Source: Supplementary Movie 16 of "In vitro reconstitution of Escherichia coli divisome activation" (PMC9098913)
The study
The authors put purified E. coli division proteins on glass-supported lipid bilayers (no cells) and image them by fluorescence microscopy, comparing wild-type (WT) FtsA, a membrane anchor for FtsZ filaments, with the mutant FtsA R286W.

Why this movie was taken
To examine FtsA self-interaction and mobility without exchange with solution. The membrane-binding helix is replaced by a His6 tag that holds FtsA on Tris-NTA lipids; more Tris-NTA means denser FtsA. Equimolar Cy3-FtsA-His6 (FRET donor) and Cy5-FtsA-His6 (acceptor) are mixed, with 1.25 µM unlabelled FtsZ present. After a few frames Cy5 is bleached in a rectangular region; Cy5 then reports recovery, and any change in Cy3 there reports FRET. Four columns, left to right: WT and R286W at 1.0% Tris-NTA, WT and R286W at 2.0%. Top row Cy5, bottom row Cy3, greyscale. 2 s per frame; the left clock runs to 04:08, the right one to 04:58. Scale bars 5 µm.

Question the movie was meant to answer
How do Cy5 and Cy3 signals in and around the bleached region behave over time, and does this differ between WT and R286W or between the two Tris-NTA densities?

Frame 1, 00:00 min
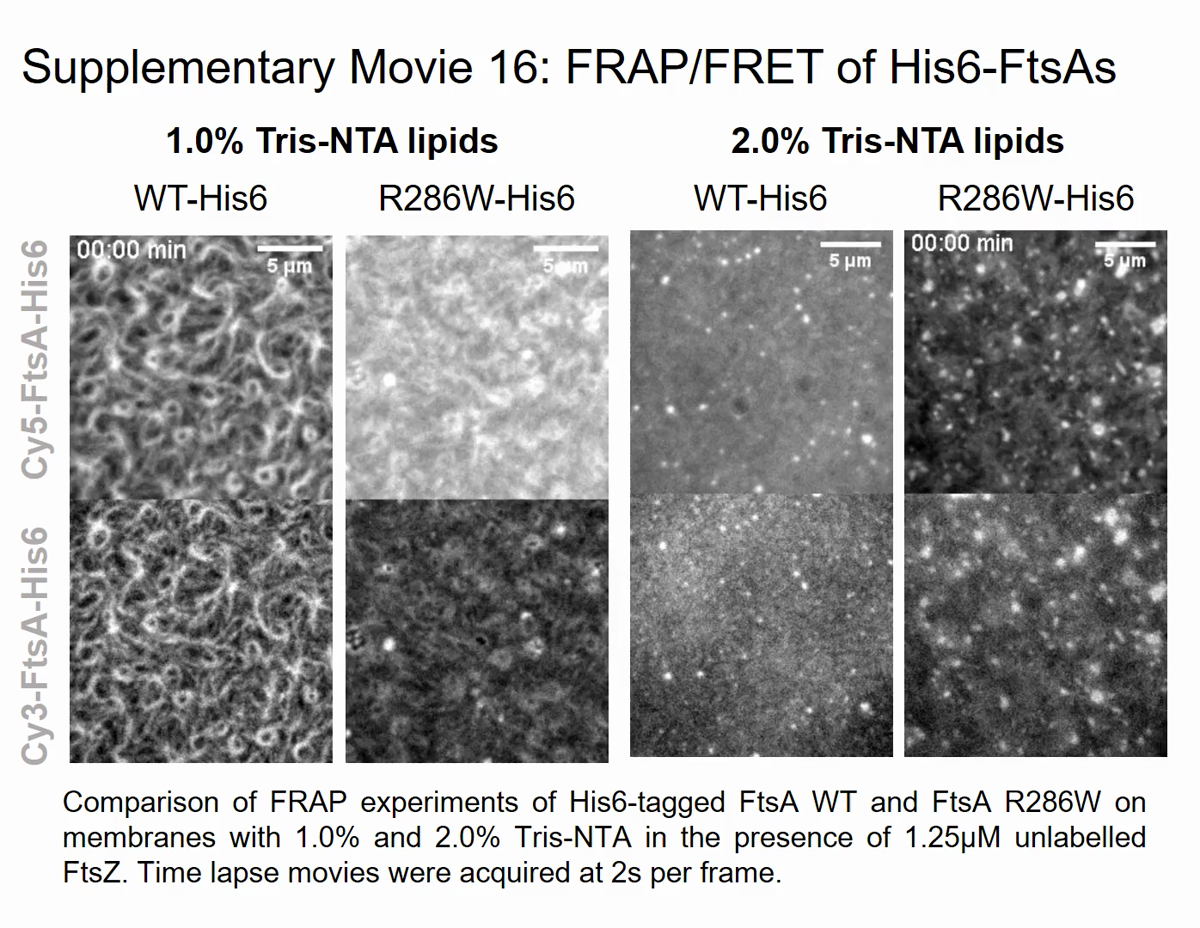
This is the membrane-proximal layer of the E. coli divisome, rebuilt without cells. FtsZ, a tubulin homologue, forms treadmilling filaments when supplied with GTP, and the actin-like FtsA ties them to the membrane. Native FtsA binds reversibly through an amphipathic helix; here His6 holds it on Tris-NTA lipids, so Cy5 recovery should come mostly from lateral movement, not exchange with solution. Bleaching Cy5 also removes the FRET acceptor: wherever Cy3- and Cy5-FtsA sit within a few nanometres, as in FtsA oligomers, Cy3 should brighten.

No region is bleached yet, and the four membranes already differ. At 1.0% Tris-NTA, WT FtsA is gathered into micron-scale rings and curved bundles that match in Cy5 and Cy3, so both pools are mixed and probably follow the unseen FtsZ filaments. R286W is patterned more weakly, with faint swirls and rings over a diffuse layer, suggesting that much of it lies outside filament bundles. At 2.0%, WT forms a nearly even carpet with sparse puncta and no visible filament network, whereas R286W shows many bright clusters, present in both channels. These could be protein assemblies or lipid-related patches. Brightness cannot be compared between panels, whose display scaling may differ, and FRET cannot be judged before the bleach.

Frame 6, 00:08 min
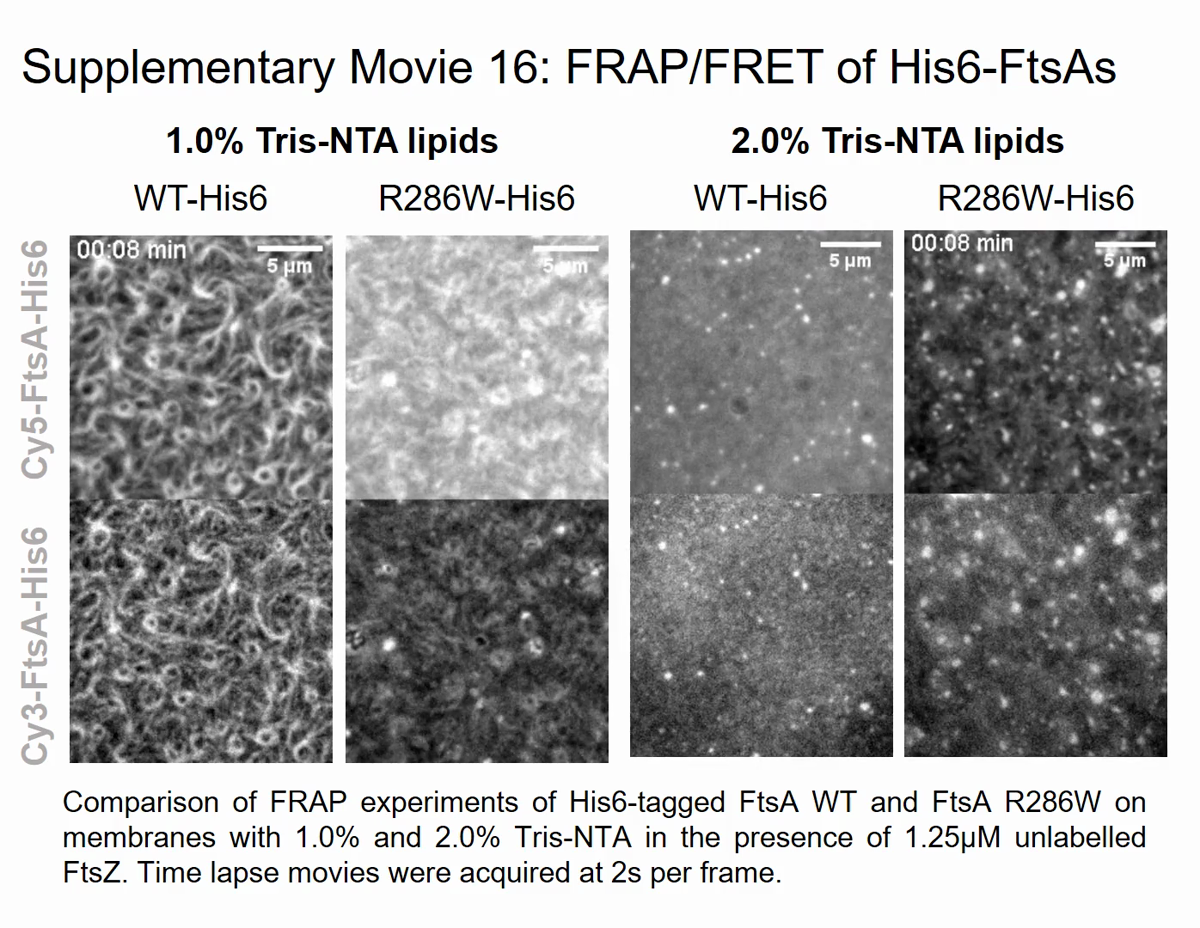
The four membranes are still in their pre-bleach state: no rectangle has lost Cy5, and neither channel shows a clear overall drift, so these eight seconds serve as the baseline for recovery and FRET.

At 1.0% Tris-NTA the FtsA pattern is being remodelled gently. In WT, the larger rings and arcs keep their places while the fine strands between them shift, in both channels. R286W's faint swirls also change in detail around bright spots that stay put. Treadmilling of the unlabelled FtsZ probably drives this, with tethered FtsA redistributing along moving filaments, although no direction of travel can be read here.

At 2.0%, the WT carpet and its puncta, and the R286W clusters, hold their positions. The larger assemblies are therefore stationary on this timescale, but that does not show that their molecules are immobile: FtsA could still diffuse through an even carpet or exchange within a fixed cluster, which only the bleach can test.

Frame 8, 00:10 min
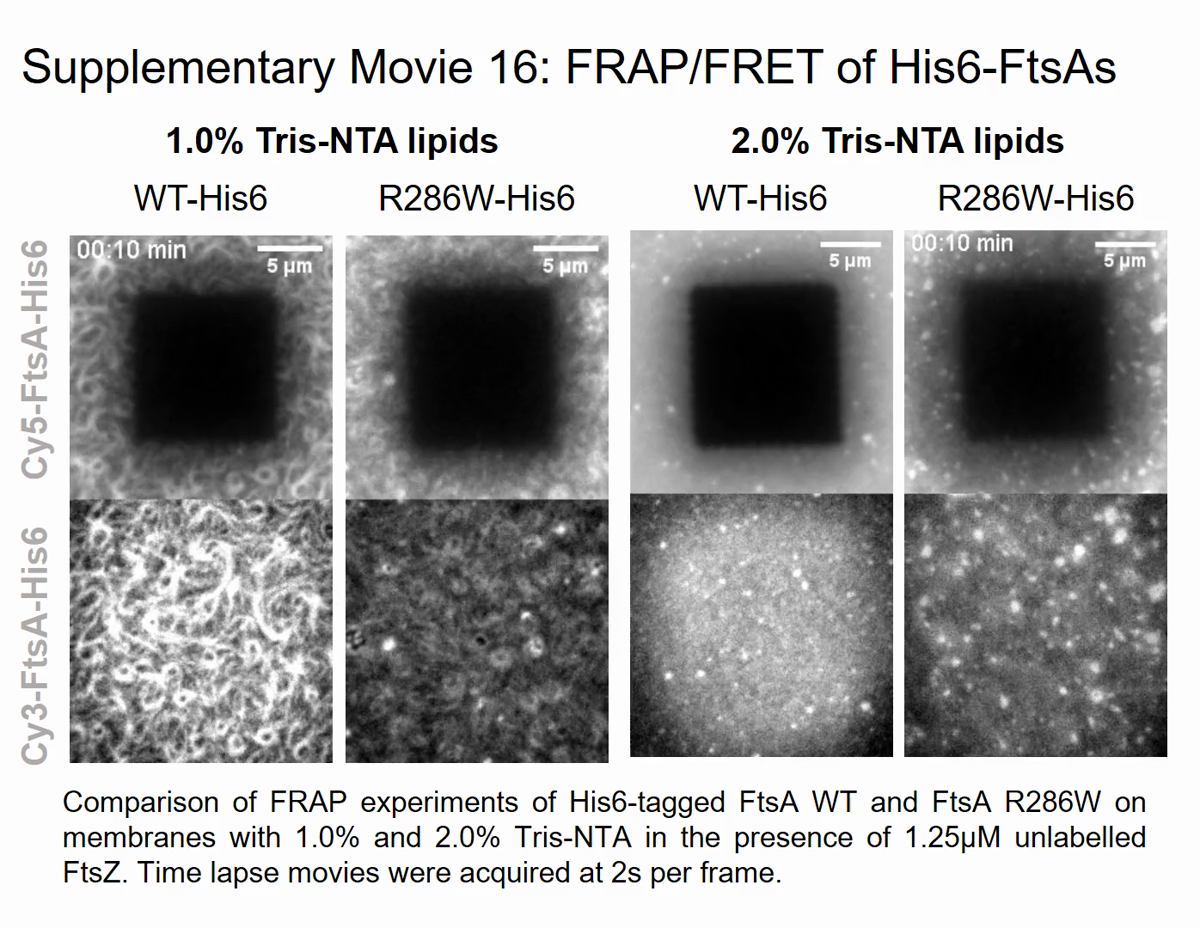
Bleaching destroys the Cy5 acceptor but leaves FtsA on the membrane: in all four samples Cy5 is lost from a rectangle about 11 µm wide, while the Cy3 rings, strands or clusters beneath it persist. Cy3 itself then reports self-association. In WT it brightens strongly, to about 1.8 times its earlier level in the rectangle at 1.0% Tris-NTA and 1.6 times at 2.0%, so many donors probably sat close to acceptors. R286W responds clearly but weakly, by roughly 15-30%, suggesting less donor quenching by Cy5. Crowding as well as specific oligomers could contribute to FRET. The display also changes at the bleach, chiefly in Cy5 but also in the 2.0% WT Cy3, so these sizes are approximate and Cy5 cannot be compared with its earlier brightness.

The Cy3 rise spreads beyond the rectangle, most plainly in WT, matching a dimmed Cy5 margin there. Stray bleaching light or bleached FtsA diffusing outward could create that margin. The 2.0% WT carpet keeps the crispest edge, a hint of slow movement, but no recovery has yet been seen.

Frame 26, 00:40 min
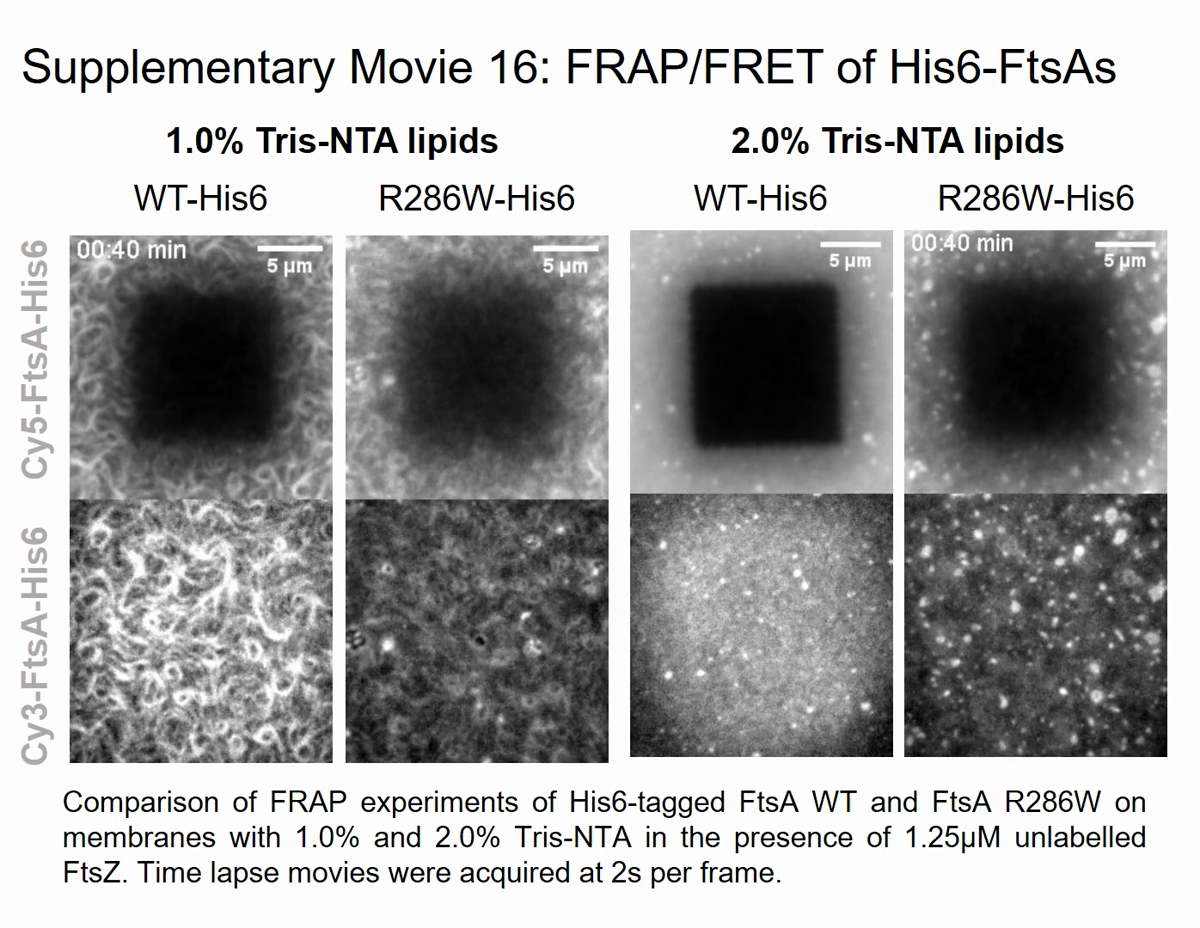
FtsA is now separating by mobility. R286W at 1.0% Tris-NTA moves back fastest: its Cy5 edge has blurred, the corners have rounded, and a faint haze brings the core to about an eighth of the surrounding Cy5. R286W at 2.0% and WT at 1.0% have so far gained little beyond their softened borders, and to a similar degree, though R286W's corners are rounder and its clusters stay put, so a mobile pool probably moves between them. Filling from the edges fits lateral diffusion rather than exchange with solution. The 2.0% WT carpet keeps an almost unchanged sharp edge. That makes stray bleaching light the likelier cause of its dimmed margin.

WT's Cy3 stays raised in the bleached area at both densities, as expected if few intact acceptors have returned. At 1.0% its rings and strands still remodel, so filament patterns can rearrange without much FtsA travelling far. R286W's diffuse Cy3 layer at 2.0% darkens within about six seconds of the bleach as its clusters sharpen, while Cy5 there is still almost absent; a focus change could explain this, so I would not read it as FRET returning.

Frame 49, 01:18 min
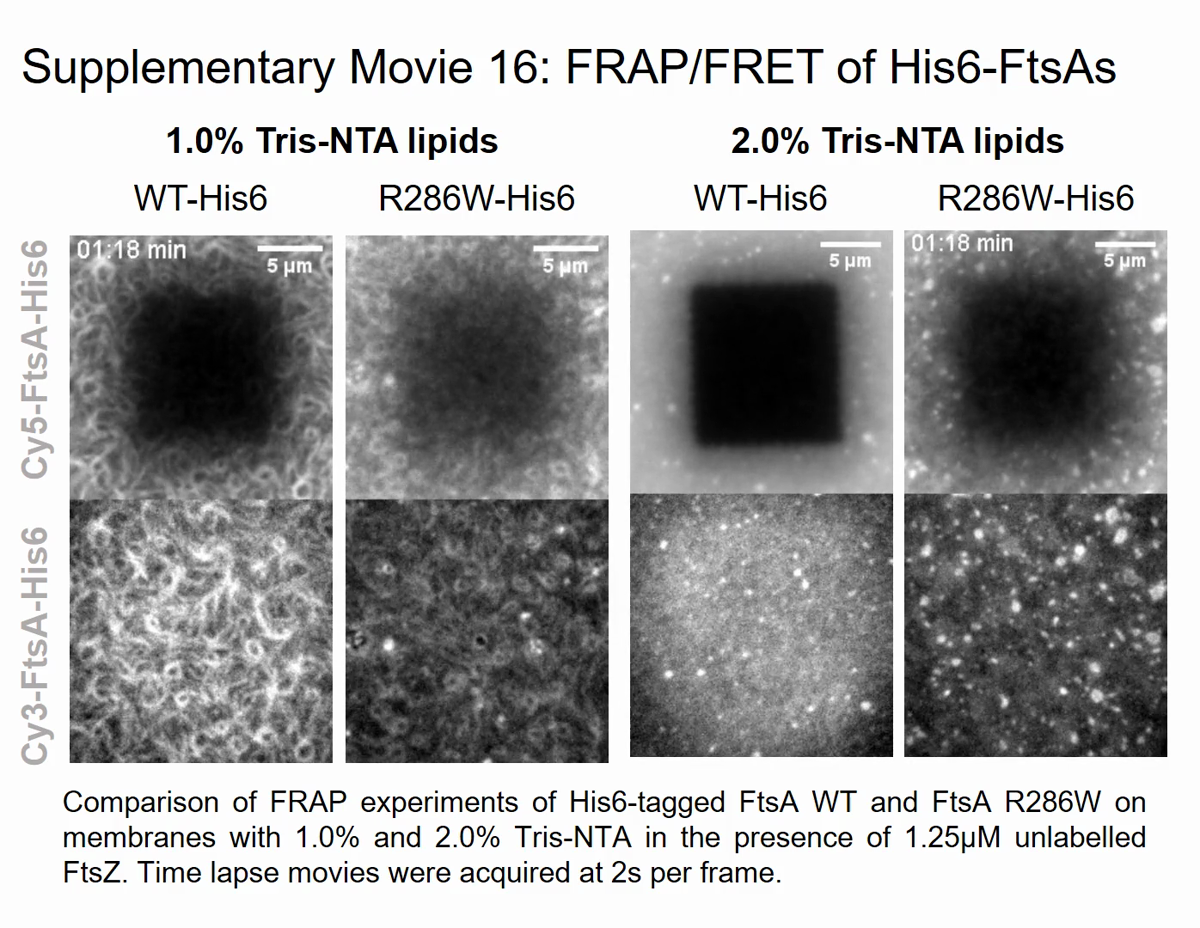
R286W FtsA at 1.0% Tris-NTA keeps flowing laterally into the bleached area: its Cy5 has risen even at the centre, leaving a shallow grey depression with no clear corners. Faint strands now show within this haze, so arriving FtsA probably joins filament-linked structures there as well as the diffuse layer. R286W at 2.0% refills more slowly from its edges and keeps a dark core; denser packing probably hinders its movement.

WT FtsA lags at both densities. At 1.0%, dim rings and strands reappear in the softened border while the centre stays dark, whereas the 2.0% carpet keeps its sharp edge. Self-associated, crowded WT FtsA would move this slowly.

WT's Cy3 rings and bundles at 1.0% lose contrast and become finer and more crowded, and the 2.0% carpet dims slightly. With so little Cy5 returned to the centre, gradual Cy3 bleaching, with remodelling at 1.0%, explains this better than restored FRET. R286W's fine Cy3 strands also keep rearranging at 1.0%, around fixed bright spots.

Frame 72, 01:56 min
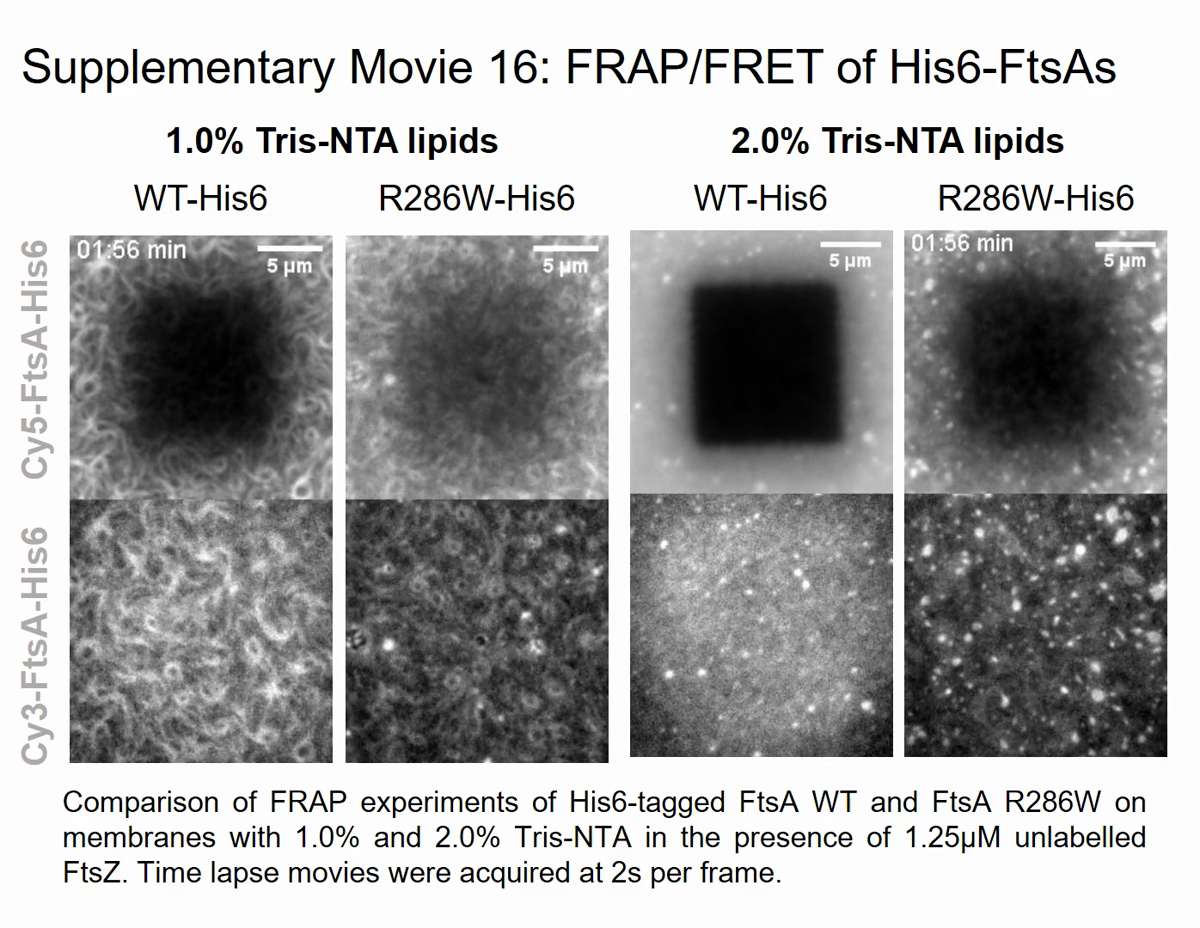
R286W FtsA keeps moving into the bleached areas. At 1.0% Tris-NTA its pace has hardly slackened: core Cy5 has risen from about a quarter to over a third of the surrounding level, and faint strands run through most of it, so returning molecules are joining patterns inside the region. A tiny spot near the centre is dark in both channels, so it is probably a gap in the FtsA layer rather than unrecovered protein. At 2.0% R286W's dark core shrinks a little and shows faint texture, while the clusters hold still, consistent with a mobile pool between them.

WT FtsA barely advances. Dim strands reach slightly further into the border at 1.0%, but the centre stays dark, and the 2.0% carpet's edge remains sharp nearly two minutes after bleaching.

At 1.0% WT's Cy3 network fades into a hazier background, although a large arc and several rings persist while fine strands rearrange. Its average Cy3 also falls, so some Cy3 bleaching probably contributes; the haze could be focus drift or loosening of FtsA from bundles, which cannot be told apart yet. The dark Cy5 centre still argues against restored FRET.

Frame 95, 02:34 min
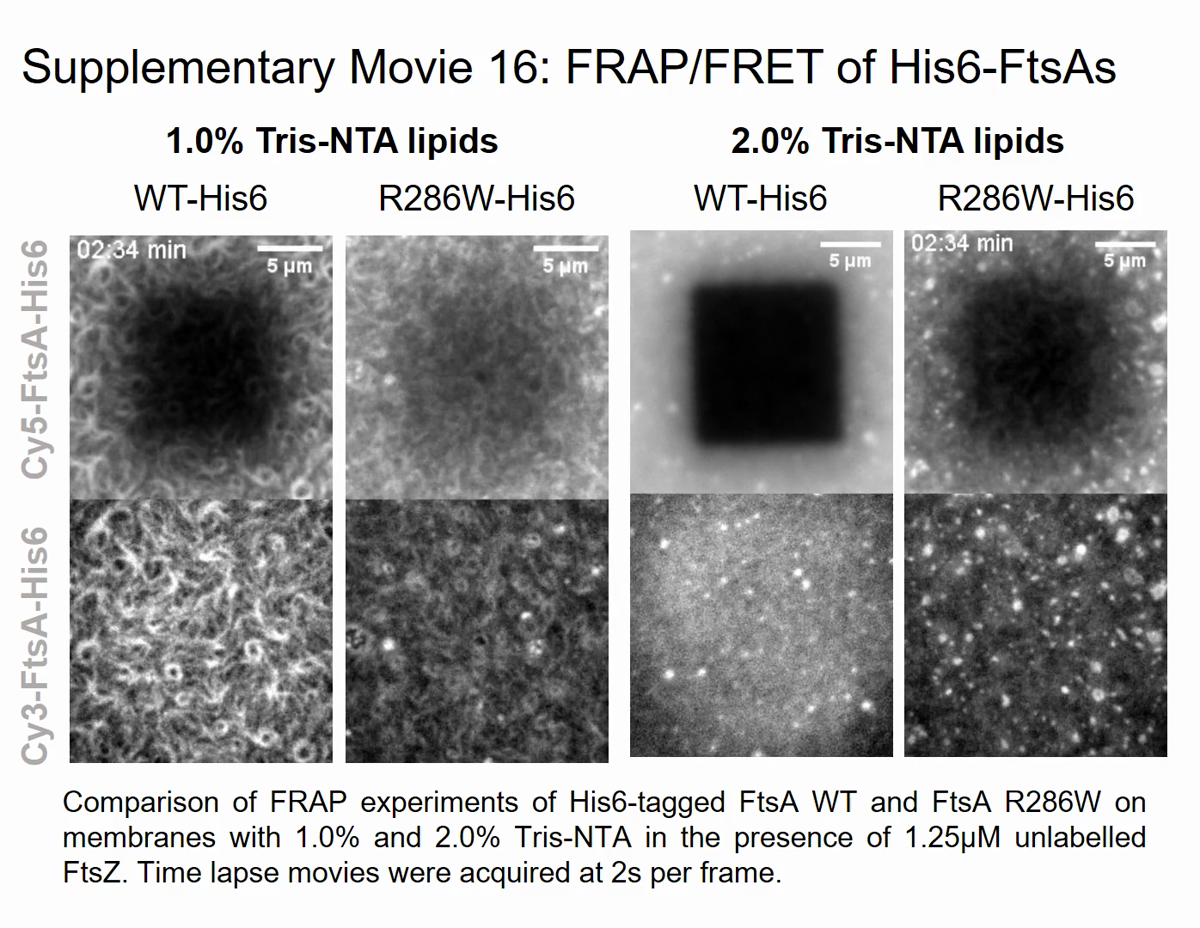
WT FtsA at 1.0% Tris-NTA has kept its filament-linked network. Its Cy3 rings and strands blur further, then sharpen across the whole field in a single step at 02:32, with recognisable rings in the same places. The average Cy3 brightness does not change at that step and Cy5 dims slightly everywhere, which points to refocusing rather than bundle reassembly or a FRET jump, so the haze was focus drift and not FtsA leaving its bundles. The slow loss of average Cy3 is separate: sharpening does not restore it, as expected for Cy3 bleaching.

Mobility still separates the proteins. R286W at 1.0% continues to fill, its core now at nearly half the surrounding Cy5 and crossed by fine strands. At 2.0% its dark core slowly contracts and now shows faint fibrous texture between fixed clusters, so returning molecules probably join filament-linked structures there too. WT at 1.0% shows only very dim strands inside its dark area, and the 2.0% carpet's edge is unchanged, as expected if packing and self-association hold molecules nearly in place.

